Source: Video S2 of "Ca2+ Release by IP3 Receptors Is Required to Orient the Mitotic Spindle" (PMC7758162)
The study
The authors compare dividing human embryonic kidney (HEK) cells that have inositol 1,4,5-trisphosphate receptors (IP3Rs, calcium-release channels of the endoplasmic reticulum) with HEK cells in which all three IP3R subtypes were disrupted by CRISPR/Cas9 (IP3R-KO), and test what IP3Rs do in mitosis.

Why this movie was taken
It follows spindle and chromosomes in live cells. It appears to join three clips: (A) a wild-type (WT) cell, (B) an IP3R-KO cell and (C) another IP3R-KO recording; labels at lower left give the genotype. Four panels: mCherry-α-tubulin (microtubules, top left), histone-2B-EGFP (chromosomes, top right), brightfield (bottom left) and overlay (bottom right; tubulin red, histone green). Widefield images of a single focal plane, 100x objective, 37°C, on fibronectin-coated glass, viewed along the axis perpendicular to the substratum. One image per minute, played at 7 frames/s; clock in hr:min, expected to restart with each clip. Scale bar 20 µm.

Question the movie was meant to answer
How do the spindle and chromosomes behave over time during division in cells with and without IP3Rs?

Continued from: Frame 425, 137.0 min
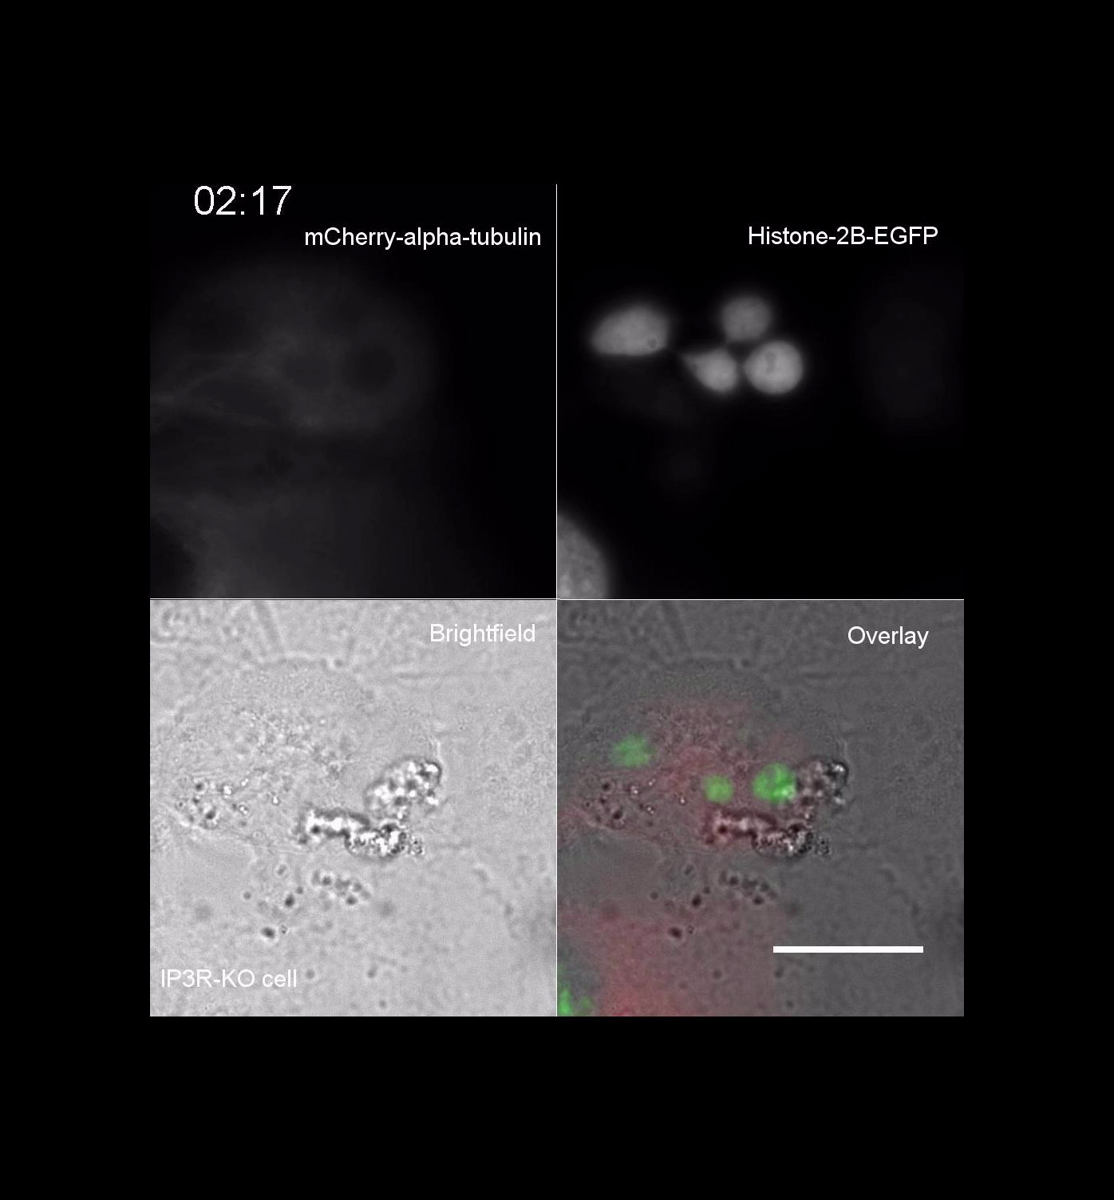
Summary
Dividing HEK cells attach chromosomes to a bipolar spindle, position it, separate the chromatids and split; in other cells, cortical dynein pulling on astral microtubules sets spindle orientation. The wild-type cell aligned its chromosomes by 00:07 on its clip clock, turned its spindle about 70° within the substratum plane, began anaphase at 00:34-00:36 and was pinched by 00:46. Its daughters rebuilt nuclei and spread side by side by 01:21.

The first IP3R-KO cell built a flat bipolar spindle, gathered its distant chromosomes by 00:23 and compacted the spindle to about 12 µm while still level. The spindle tilted at about 00:35 and stayed tilted until anaphase at about 01:00. Both daughters shared focus by 01:10, still joined by a bridge.

The second knockout cell started with a tilted, off-centre spindle, and its plate was nearly face-on by 00:23. Its chromatin bent around a tubulin focus, opened into a ring by 01:01 and became four rounded bodies within one spread outline by 02:17. Whether a second daughter exists at another height is unresolved.

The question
The movie answers partly. Wild-type and knockout spindles both moved. The wild-type spindle stayed level until 00:33 and at most tilted slightly for two or three minutes as anaphase began. The knockout tilts lasted: about 24 minutes in the first cell (00:35-00:59), and from the start of the clip through metaphase in the second. A brightfield movie from the same study agrees: its wild-type plate stays edge-on until the cell divides, while its knockout plate loses its edge-on line about an hour before division.

IP3Rs were not needed for bipolar assembly in these cells, or for chromosome capture and visibly even separation in the first knockout. Anaphase timing did not differ clearly. Segregation and cytokinesis in the second knockout remain unproven. With one wild-type and two selected knockout cells, no rescue and one focal plane, the movie supports an orientation defect but shows neither its frequency nor its mechanism.

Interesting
1. The second knockout's chromatin went from a ring (01:01) to four rounded bodies (02:17). This could be one daughter's nucleus that reformed around its spindle pole and then fragmented, or failed cytokinesis. The bodies' summed area is close to one wild-type daughter nucleus, which favours the first, but no second nucleus ever came into focus, which favours the second. I am sure of the lobes, not the cause; wild-type nuclei also became lobed, though less. Confocal z-stacks with membrane and lamin markers, across many cells of both genotypes, would decide.

2. The first knockout's spindle was level while the cell was flat and tilted as it rounded; the knockout cell in the brightfield movie did the same, whereas both wild-type cells rounded without a lasting tilt. Flatness may mask an orientation defect. Confidence is low, from so few cells. Confining wild-type and knockout cells to set heights and measuring tilt would test this.

3. The first knockout divided along a tilted axis, yet both chromatid sets were in focus about 9 minutes later, while one daughter kept its retraction tail. Adhesion may correct a misoriented division after the fact. In HeLa cells, integrin-linked kinase connects adhesion to the dynein machinery, and its loss raises mean spindle tilt from about 5° to 16° (PMC4323648), so adhesion could also act earlier, on the spindle. The recovery is fairly clear, the tail's role a guess. Laser-cutting the tail or changing fibronectin density, with 3D imaging, would test it.

